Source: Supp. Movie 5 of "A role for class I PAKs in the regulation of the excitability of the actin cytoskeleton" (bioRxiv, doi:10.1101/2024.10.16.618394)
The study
PAKs are kinases that act downstream of the small GTPases Rac and Cdc42. The authors block PAK kinase activity with small-molecule inhibitors or express mutant PAK constructs in cultured mammalian cells, and examine the actin cytoskeleton and cell shape.

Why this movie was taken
Most of the work uses mouse embryonic fibroblasts; this movie tests a second line, B16F1 (mouse melanoma), widely used for actin studies. A live cell on fibronectin-coated glass is filmed by widefield fluorescence before and during acute addition of G5555, an ATP-competitive PAK kinase inhibitor (10 µM), to the dish. The single greyscale channel is transiently expressed green fluorescent LifeAct, which marks actin filaments (the text says eGFP, the figure legend mEmerald). The paper calls the prominent actin fibres in the cell before the drug stress fibres. One panel, 200 frames; the printed clock runs from 0 to 63 min, about 19 s per frame if evenly spaced. The moment of drug addition is not stated in the text or visible in the two frames checked. Scale bar 20 µm.

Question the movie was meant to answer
Does the actin cytoskeleton of a B16F1 cell change after G5555 is added, and if so how, where and when?

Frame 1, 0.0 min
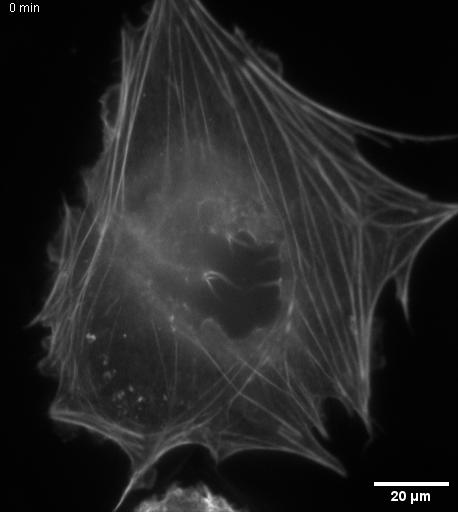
The cell is a well-spread B16F1 melanoma cell whose actin is organised mainly for tension. In adherent cells generally, stress fibres are bundles of actin filaments, crosslinkers and myosin II that pull on integrin adhesions, here to fibronectin, while Rac drives branched actin assembly in lamellipodia at the edge. Class I PAKs, activated by Rac and Cdc42, can act on both systems, for example through LIM kinase and cofilin or through regulators of myosin. G5555 blocks their kinase activity, so the experiment asks which actin structures depend on it.

At the first time point, LifeAct marks long, nearly straight stress fibres running through much of the cell and converging on pointed corners, probably adhesion sites, although no adhesion marker is present. Between these corners the edge curves inward along thick actin bundles, as expected of a margin under tension. Protrusion is modest: small ruffle-like folds lie along one flank, with no broad lamellipodium. A sharply bounded, LifeAct-poor area crossed by thin actin strands lies near the centre. Its signal is still more than ten times that of bare glass, so it is probably not a hole through the cell but a region with little cortical actin, perhaps beneath the nucleus or a thick part of the cell body. Actin-rich puncta cluster near one corner, possibly on vesicles. I take this as the pre-drug baseline.

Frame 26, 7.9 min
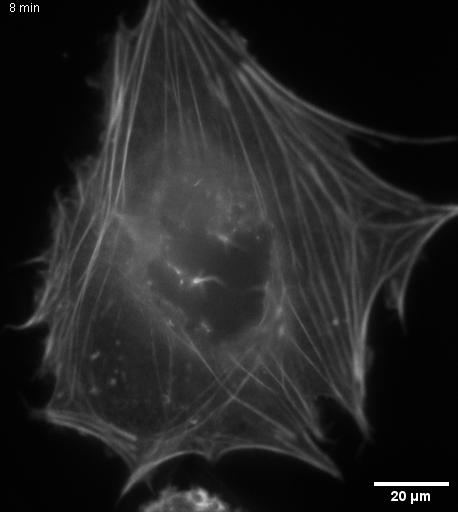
The cell keeps its tension-bearing stress fibres over these eight minutes while its weaker edge and central actin remodel. The same long LifeAct-marked bundles, pointed corners and inward-curved margins can still be recognised, so the contractile framework shows no sign of general disassembly. Small ruffles along the flanks fold out and disappear within a minute or two, probably through Rac- and Arp2/3-driven assembly, and a few thin spikes lengthen on the ruffling flank. One trailing tip shortens slightly.

The central LifeAct-poor area shifts and is reshaped without growing. Relative to the surrounding fibres, its rim on the side away from the ruffling flank moves inward by 2–3 µm, while the near side deepens and extends by 1–2 µm, so its size stays roughly constant. Its thin strands reorganise into short, bright foci. A scalloped rim that moves in on one side and out on the other suits local growth and clearing of cortical actin better than the outline of a nucleus, although a nucleus lying above it cannot be excluded. With the addition time unknown, I cannot assign this to PAK inhibition.

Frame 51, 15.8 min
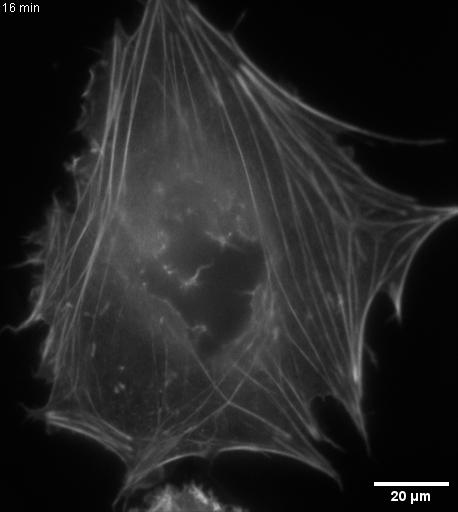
The cell still holds its contractile framework. The same long stress fibres, pointed corners and inward-curved margins persist, and the bundles neither dissolve nor lose their anchorage as a group. If G5555 is already present, these fibres have not yet responded visibly; if not, this is further baseline.

Turnover is concentrated at the edge and centre. The ruffling flank repeatedly extends small sheets that fold or vanish within a minute or two, and late on it forms a run of curled, LifeAct-rich ruffles, probably from short bursts of Rac- and Arp2/3-driven assembly. They do not merge into a sustained lamellipodium. The long trailing tip shortens a little further.

The central LifeAct-poor area grows modestly, by about a tenth: it extends 2–4 µm toward the ruffling flank and toward the lower margin while its lower right rim moves slightly inward, so its boundary is being remodelled rather than simply pulled back. The star-like focus inside it stretches into a branched strand. A rounder dim zone beside it, rimmed by puncta and about 14 µm across, could be the nucleus, but no marker confirms this.

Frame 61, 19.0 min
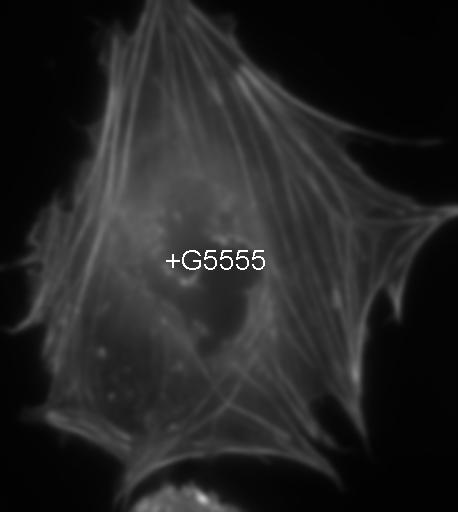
The cell enters drug treatment with its contractile system intact: G5555 is marked as added at about 19 min, so everything described so far, including the reshaping of the central LifeAct-poor area, is baseline remodelling and not a response to PAK inhibition. Up to the addition, the stress fibres, pointed corners and inward-curved edges hold their positions. The softened image carrying the label is a blurred copy of the last pre-drug view, so it adds no information about the cell and shows neither actin disassembly nor loss of focus.

In the minutes before, the curled ruffles on the flank flatten and give way to small, thin sheets and a short pointed protrusion, continuing the brief cycles of probable Rac- and Arp2/3-driven assembly. Away from the edge, the cell fires one brief actin burst: at about 17–18 min a small hooked, LifeAct-rich structure appears among the fibres beside the central area, reaches its rim and fades within about two minutes, without spreading. The rim there bulges inward by 2–3 µm. So this cortex can already switch on actin assembly locally before PAK is inhibited, but the burst ends itself. The central branched actin strand persists, and the rounder dim zone beside it shows a clearer arched outline, modestly strengthening the case for the nucleus.

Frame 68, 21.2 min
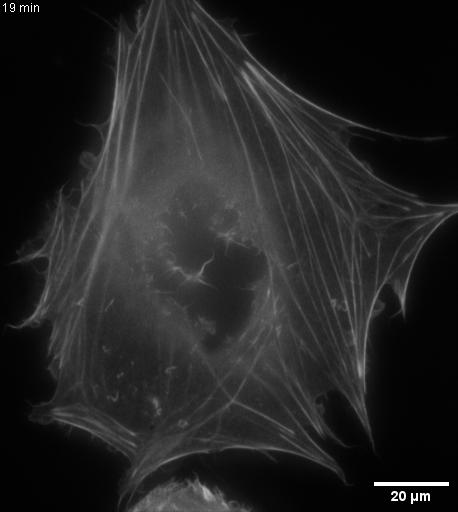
The cell shows no clear response to G5555 yet: its contractile framework comes through the addition intact. The LifeAct-marked stress fibres run between the same anchored corners, the Y-shaped fibre junction near the lower margin is in place, and the inward-curved edges have not slackened.

The frame's own clock reads 19 min, the same as the last view before the drug, so recorded drug exposure is very short. Kinase inhibition could begin quickly, but loss of substrate phosphorylation and actin rearrangement may take longer.

Addition did disturb the dish: the cell is displaced by about 1.6 µm and is viewed in a slightly different, sharper focal plane. Fine strands around the central LifeAct-poor area, which stand out more now, may therefore only be better resolved. Small curled or ring-like actin structures lie at the edge of the lower notch, among the right-hand fibres and near the lower left. Those among the fibres and at the lower left have counterparts just before addition, so they are part of the baseline and should not be attributed to PAK inhibition; they may be tiny ruffles or actin around vesicles. The central area and its branched strand persist.

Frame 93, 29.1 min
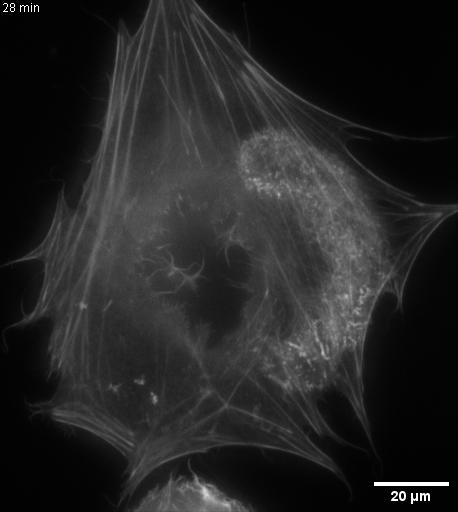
The cell launches a self-propagating wave of actin assembly, its first major change after G5555 addition. By the movie's clock, faint LifeAct-marked loops appear among the fibres beside the central LifeAct-poor area at 21–22 min, within about 5 µm of the brief burst that faded before the drug. This time the actin does not fade: it becomes a dense disc by 24 min, then spreads and clears behind its front. By 28 min it is a crescent about 70 µm long, its ends having moved at roughly 6 µm/min, a speed also reported for circular dorsal ruffles in fibroblasts (PMC4289068). Actin probably assembles at the front and disassembles behind, as in excitable Rac-, PI3K- and Arp2/3-driven waves of other cells; carriage of one fixed patch would not explain this expansion. The front dies at the central area, leaving the crescent open there.

Stress fibres remain visible in its wake, although several right-hand bundles look weaker. The left flank, still ahead of the wave, loses most of its curled ruffles, and its straight fibres dim somewhat. Starting minutes after addition, the wave may reflect lost PAK-dependent restraint, but a spontaneous or disturbance-triggered wave remains possible, since related B16-F10 cells form actin waves without a PAK inhibitor (PMC3206032). A ventral wave and a circular dorsal ruffle cannot be distinguished here.

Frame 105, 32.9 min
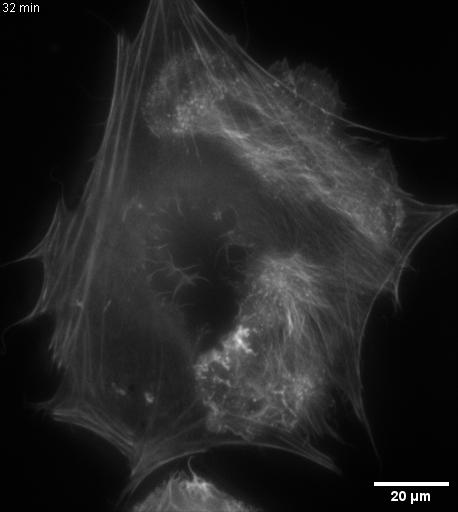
The cell's actin wave breaks in two and starts remodelling both the margin and the fibres it crosses. Around 30 min on the clock the middle of the crescent spreads back toward the central LifeAct-poor area, across territory cleared minutes earlier, then empties by 32 min to leave two segments. Refilling so soon suggests short refractoriness, though inward flow of assembled actin could contribute.

The upper segment's tip advances at about 7–8 µm/min. Where this segment meets the inward-curved edge, the cell pushes thin sheets several micrometres beyond the edge bundle, probably by Arp2/3-driven assembly. The lower segment carries a ragged, LifeAct-rich front along the rim of the central area.

Fine, curved filament arrays, possibly gathered by myosin, now replace many straight right-hand fibres, and the Y-shaped junction is no longer visible, though the wave may hide it. Left-flank fibres, which the wave has not reached, keep their straight courses but have lost nearly a fifth of their contrast in these four minutes. So the replacement of fibres is local to the wave, while a milder dimming reaches ahead of it. That dimming may come from actin or LifeAct being drawn into the waves, or from a general weakening of fibres under G5555; this movie cannot separate the two.

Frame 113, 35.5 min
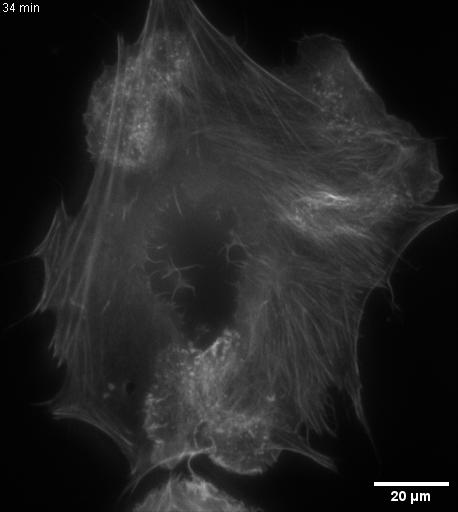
The cell turns its actin waves into protrusion: where fronts reach the margin, thin sheets push past edges that tension had kept curved inward. The upper-right sheet advances roughly 10 µm and engulfs a long edge fibre, whose outer part can no longer be traced. The lower segment spreads about 13 µm around the central LifeAct-poor area and bulges past the lower edge bundle toward the neighbouring cell; that bundle now looks interrupted or covered. Arp2/3-driven assembly probably drives these sheets, perhaps helped by locally reduced contractility.

The upper segment splits again. Its left part crosses to the left flank at about 6 µm/min and protrudes there, while the straight fibres remain visible through it, so wave arrival does not dissolve stress fibres at once. Its middle part drifts inward and gathers into bright, curved filaments, suggesting myosin-driven compaction or flow alongside new assembly.

Behind the lower front, fine fanned bundles remain instead of the former thick fibres. The timing after G5555 fits lost PAK restraint but does not prove it.

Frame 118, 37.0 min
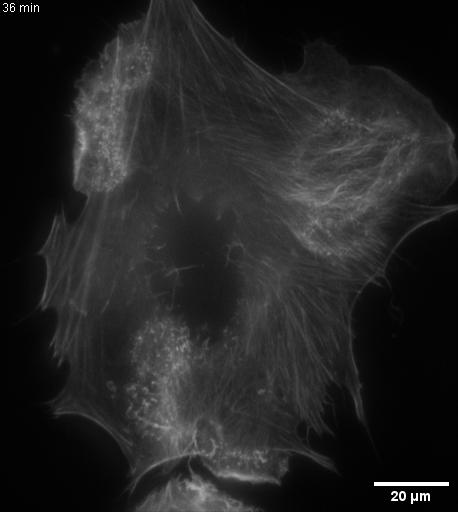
The cell sends its waves outward into the margin and joins local protrusions into a fan. On the left flank, the wave's inner boundary clears outward at about 6 µm/min while its outer edge gains only about 3 µm and builds a dense ruffle, so actin is probably disassembling behind faster than the membrane advances. Straight fibres remain in its wake, again showing that one passage need not destroy them.

The upper-right lobes merge into a smooth, thin sheet by filling the concave edge between them, although the upper tip draws back. Behind it, the bright inward band loosens into a wide swirl of curved filaments, so its earlier compaction was transient.

The lower front leaves the lower rim of the central LifeAct-poor area, advancing partly along that area's left side and partly into the sheet facing the neighbour. An actin line now crosses that sheet's base, suggesting the edge bundle was covered rather than severed. The central strand loses branches. Together, these changes favour sustained excitability during G5555 exposure, without proving its cause.

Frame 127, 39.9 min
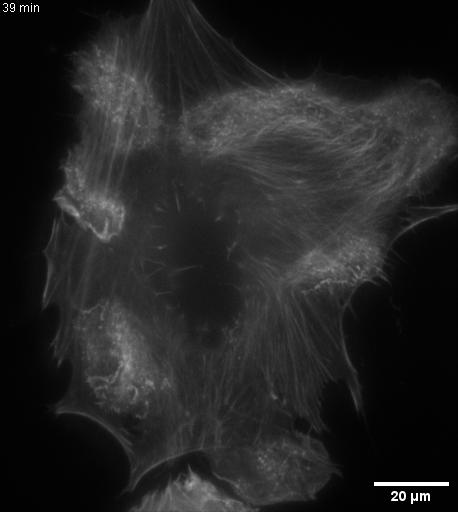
The cell now carries several separate actin waves, which split and travel in different directions. On the left flank the band divides by about 38 min on the clock: its lower part runs along the margin at about 4–5 µm/min and forms a curled ruffle, while its upper part spreads inward. Straight stress fibres persist between them, fainter than before the wave, so they again survive a passage.

The large right-hand swirl also divides. One front crosses the upper cell at about 10 µm/min and ends some 5 µm from the left-flank wave; the other reaches the concave right edge. The arcs of curved filaments left between them probably reflect myosin acting on newly assembled actin. The lower patch moves roughly 14 µm toward the left flank and clears behind.

Protrusion is transient at the upper-right fan, whose upper tip withdraws, but the sheet facing the neighbour widens by more than 10 µm. The bundle at its base is now hard to trace on that side, weakening my earlier view that it was only covered. Repeated splitting supports local, self-sustaining actin excitability during G5555 exposure.

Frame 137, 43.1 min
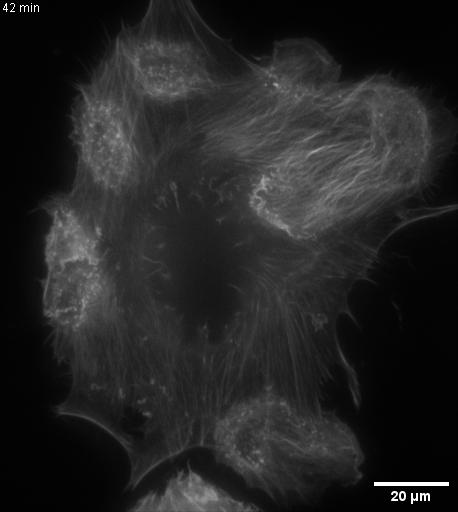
The cell's separate waves now collide, merge and re-split, and the left-flank stress fibres finally give way. The upper left-flank wave and the front crossing toward it fuse by about 40 min on the clock. Their shared zone gathers into converging filaments, probably drawn together by myosin, then clears by about 42 min, leaving one patch on the flank and one near the upper tip. Lower on the flank, two patches meet along a seam. Clearing after fusion suggests each wave leaves briefly refractory cortex.

The straight fibres in this region, which I had noted as surviving passages, are now mostly replaced by finer filaments, so loss may be cumulative.

On the right, the small patch at the concave edge dwindles to remnants, while a curled front from the swirl moves toward the central area at about 10 µm/min, trailing aligned, contractile-looking bundles. A new thin lobe pushes roughly 12 µm beyond the upper edge, probably by Arp2/3-driven assembly, and the lower sheet's actin spreads inward as a ring.

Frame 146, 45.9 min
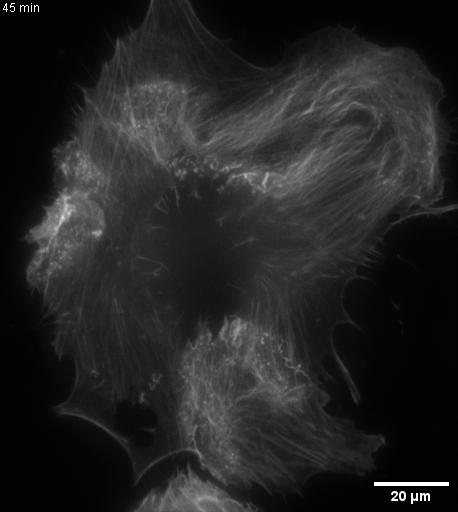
The cell's waves now close in on the central LifeAct-poor area from two sides but do not enter it. The two upper-left patches fuse by about 45 min and advance to its upper rim, while the lower ring spreads about 20 µm inward, near 7 µm/min, to its lower rim, leaving fanned bundles behind. Its interior stays empty apart from the old strands, so it may lack membrane or cortex able to support a wave.

The curled right-hand front does not continue inward: it turns along the swirl's lower side and fades near the concave edge. At about 44–45 min a new front starts in the array it left behind. A small LifeAct-rich focus brightens among the nearly parallel fibres, becomes a speckled patch within one frame and, within about a minute, a ragged front along the upper rim that meets the upper-left wave. The fibres above it turn into a bent band, clearing a strip below the upper margin. Growth from a single focus points to fresh, probably Arp2/3-driven assembly, while the bending of the band may add myosin-driven contraction.

At the margin, the upper lobe merges with the fan into one smooth sheet, and the left flank protrudes about 5 µm. Recently crossed cortex can therefore start a wave as well as carry one during G5555 exposure.

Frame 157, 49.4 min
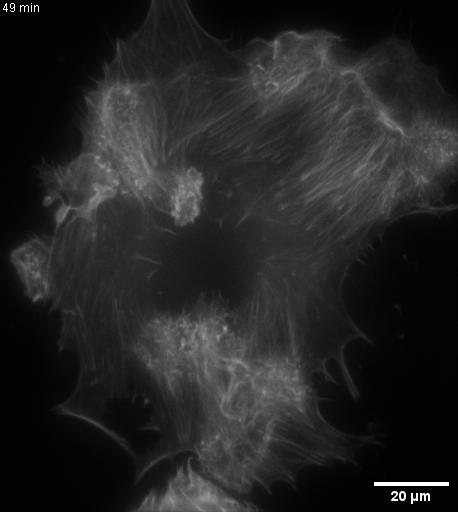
The cell redirects its waves: the upper rim front collapses to one focus, while the fibre band behind it sweeps outward and becomes protrusion. By about 47 min that band refills the strip cleared below the upper margin, so the clearing was short-lived. From 48 min, probably Arp2/3-driven ruffles push the upper and right edges out. The fan between them clears, leaving a condensed actin cord at its base, perhaps gathered by myosin.

The surviving focus regrows into a discrete patch that crosses the former upper rim of the central area by roughly 10 µm, so at least the upper part of this area can support a wave.

The left-flank wave divides into an outer lobe and an inner patch, and the margin between them retracts over straight fibres that remain. The lower wave spreads about 12 µm toward the left flank, while the sheet it left behind withdraws into concave arcs between spikes, suggesting that tension persists under G5555.

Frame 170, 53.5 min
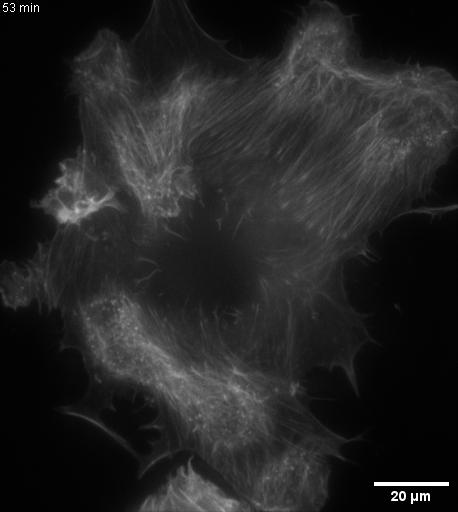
The cell hands its upper-left cortex from one wave to another within minutes. The focus that had entered the central area dies by about 50.7 min, and the actin around it clears to expose converging straight bundles. The right-hand array then sweeps inward behind a curled front, crosses the upper cell at roughly 10 µm/min and reinvades this territory from about 52 min. Cortex that has just cleared is therefore refractory only briefly. Bundles remain visible through the new wave, and parallel fibres lie in its wake, so tension-bearing actin probably coexists with wave assembly under G5555.

The lower wave separates. One part reaches the margin and pushes out a rounded lobe beside the neighbour; the other spreads in two directions into a band about 55 µm long, with ring-like ends at 52.2 min joined by bundles, probably gathered by myosin.

Upper-left, upper and right margins also form discrete lobes, while the left-flank wave condenses into a dense ruffle. Most of the central area remains LifeAct-poor.

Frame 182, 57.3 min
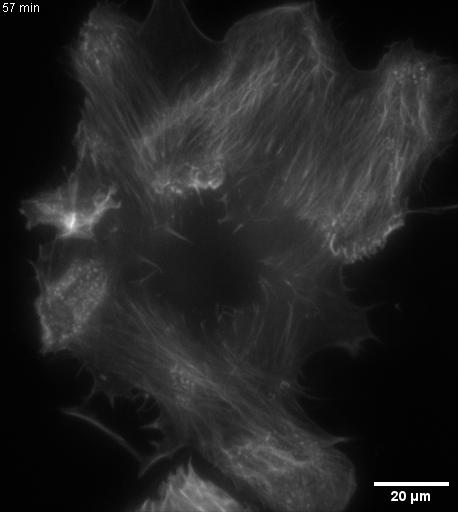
The cell clears one wave from its upper-left cortex and sends in another within about three minutes, again pointing to brief refractoriness. The inward front collapses by 54.8 min, and its remaining actin shifts outward and shrinks to a patch that is nearly gone by 57.3 min. This exposes straight, converging bundles, so tension-bearing actin persists or quickly reforms after a wave.

The right-hand array splits around a cleared gap. One curled front crosses inward at roughly 12 µm/min and reaches these bundles, while another moves more slowly toward the concave right edge. Both trail aligned filaments, probably organised by myosin behind Arp2/3-driven assembly. The upper lobe widens into a taut, smooth-edged sheet, now separated from the right lobe by a concave margin without its former thick cord.

The lower band also divides: one end occupies the left margin as an outer lobe retracts by about 10 µm, the other widens the lobe beside the neighbour, and only a small remnant stays among straight fibres between them. Under G5555, protrusion and contraction continue to alternate locally.

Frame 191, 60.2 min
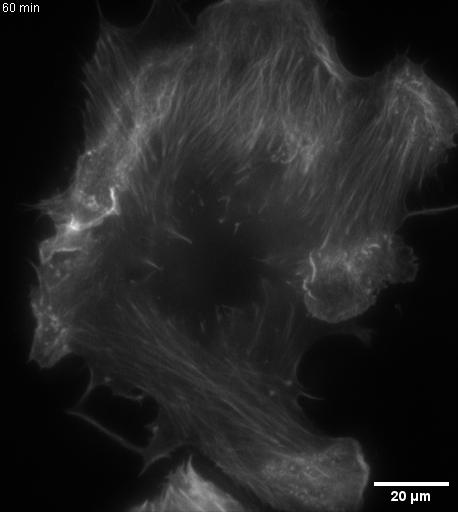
The cell sends its waves outward again, leaving bundled actin behind them. The curled front in the upper-left cortex stops moving inward; its inner side clears and the wave shifts about 25 µm toward the left flank, reaching the dense ruffle there by 60.2 min. Straight fibres radiate through its wake, so bundles again survive or re-form quickly, probably with myosin's help.

On the right, the front crosses the concave edge and builds a rounded lobe, advancing about 16 µm at 5–6 µm/min, probably by Arp2/3-driven assembly. Long parallel fibres link it to the upper-right lobe, which also protrudes. Between them and the upper-left wave, curled actin appears at about 59.2 min and spreads, suggesting that recently cleared cortex can start a new wave.

The small lower remnant disappears from among intact straight fibres, while the lobe beside the neighbour gains about 4 µm and a ruffled rim. The upper-left tip, now without its wave, pulls back slightly. Under G5555, protrusion follows the waves while tension-bearing actin persists between them.

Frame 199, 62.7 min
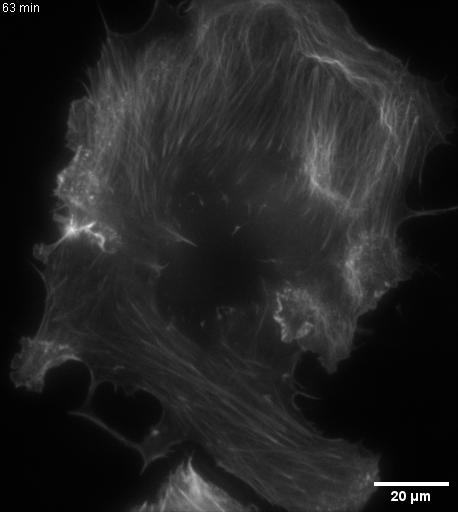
The cell opens its newest upper-cortex wave into a ring, showing again that recently cleared cortex soon regains excitability. The curled patch first condenses, then splits from about 61.1 min. One front reaches the upper-right bundles at roughly 10 µm/min, another moves downward at about 7 µm/min, and the inner side barely moves. Parallel fibres span the cleared interior, so bundled actin again survives or re-forms there.

Between the upper lobes, the cell fills the concave edge with a thin sheet, probably by Arp2/3-driven assembly, and the former edge bundle becomes a cord at its base. The right lobe divides into a curled inward ring and a marginal patch while its lower tip gains over 10 µm. The left-flank wave moves outward to the margin, leaving straight fibres; the margin below it retracts, and the lobe beside the neighbour loses its ruffle.

More than 40 minutes after G5555 addition, waves persist without wholesale bundle loss. Without a vehicle control here, the link to PAK inhibition rests on timing.

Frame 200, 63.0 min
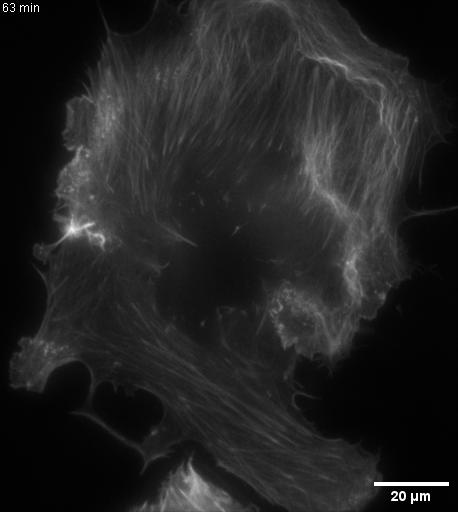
The cell is still cycling actin as the movie ends, and in this single step of about 19 s its wave fronts keep opening into rings. In the curled ring beside the lower right lobe, the internal actin clump disappears while the rim spreads outward by about 1–2 µm, as expected if assembly at the rim is followed by rapid disassembly behind it. The adjacent margin gains roughly 2–3 µm of thin sheet, probably through Arp2/3. The right lobe's inner actin condenses in place and now connects with the downward-moving front above it, probably by new assembly in the gap. On the left flank, the wave keeps clearing from its inner side, and a thin, sharply rimmed sheet opens at the margin above.

Parallel bundles remain intact. The cell therefore ends with propagating waves and tension-bearing actin coexisting after more than 40 minutes of G5555, with no sign of the waves dying out.

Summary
This B16F1 cell balances stress fibres, which pull on corners that are probably adhesion sites, against actin assembly that pushes the edge out. Until G5555 was added (about 19 min), long stress fibres and inward-curved margins dominated. Ruffles were brief, a central LifeAct-poor area was remodelled, and one small actin burst beside it at 17–18 min faded without spreading. The framework was still intact just after addition.

At 21–22 min a small actin cluster appeared within about 5 µm of that burst. It spread into a crescent about 70 µm long by 28 min, then broke into several waves. Fronts travelled at roughly 4–12 µm/min, split, merged, started anew and re-entered recently cleared cortex, probably through Rac- and Arp2/3-driven assembly with disassembly behind. From about 30 min, fronts reaching the margin pushed out thin sheets, while margins left without waves often retracted.

Original fibres were replaced region by region as waves passed: on the right by about 33 min, and largely on the upper left flank by about 42 min. Left-flank fibres also dimmed before any wave reached them. Finer, parallel bundles, probably organised by myosin, formed in the waves' wakes. Waves were still running at 63 min.

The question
Yes, actin changes markedly after G5555 addition. The frames at 0 and 21.2 min (clock 19 min) share the same stress-fibre framework. The first wave begins 2–3 min after addition, beside the central area, then spreads through most of the cell and into its margins. The 39.9, 53.5 and 63.0 min frames show separate waves, convex lobes and new parallel bundles replacing most of the original fibres. Bundled actin is therefore reorganised, not abolished.

The movie answers what, where and when clearly for this cell, but cause only partly. There is one cell, no vehicle control, washout or PAK activity readout, and addition moved the field by about 1.6 µm and changed focus. Related B16-F10 cells make actin waves without a PAK inhibitor (PMC3206032), so the drug may amplify an existing capacity. In its favour, 19 min of baseline held no spreading wave, and a fibroblast in the same study forms a ring of actin puncta and a large sheet roughly 10 min after G5555. The neighbour is mostly out of view.

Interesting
1. The first wave starts where a burst had just died before the drug, and waves re-enter cleared cortex within about 2–3 min. PAK activity may normally stop such bursts from spreading, possibly through feedback on Rac. I am confident of the shared site and of re-entry, but not of the mechanism; one coincidence of site could be chance. Image a Rac activity sensor with LifeAct, compare vehicle, G5555 and washout, and then inhibit Rac, PI3K or Arp2/3.

2. Waves leave aligned bundles behind them, some straight fibres survive a passage, and fibres ahead of the waves dim. Waves may compete with fibres for actin, and branched actin may then be recycled into bundles without PAK activity. I am confident of the bundles, but the dimming could partly reflect LifeAct moving into the waves, and contractility is a guess. Image myosin II and paxillin by TIRF, measure traction, photoactivate wave actin to follow its fate, and inhibit myosin or formins.

3. Most fronts stop at the central LifeAct-poor area, although one crossed its former upper rim by about 10 µm near 49 min. The area is much brighter than bare glass, so it is probably not a hole; it may lie under the nucleus or lack suitable cortex or substrate contact. Circular dorsal ruffles in fibroblasts can likewise reverse at the nucleus (PMC4289068). I am moderately sure it is a barrier, but unsure what it is. Image membrane and nuclear markers with confocal or interference reflection microscopy.

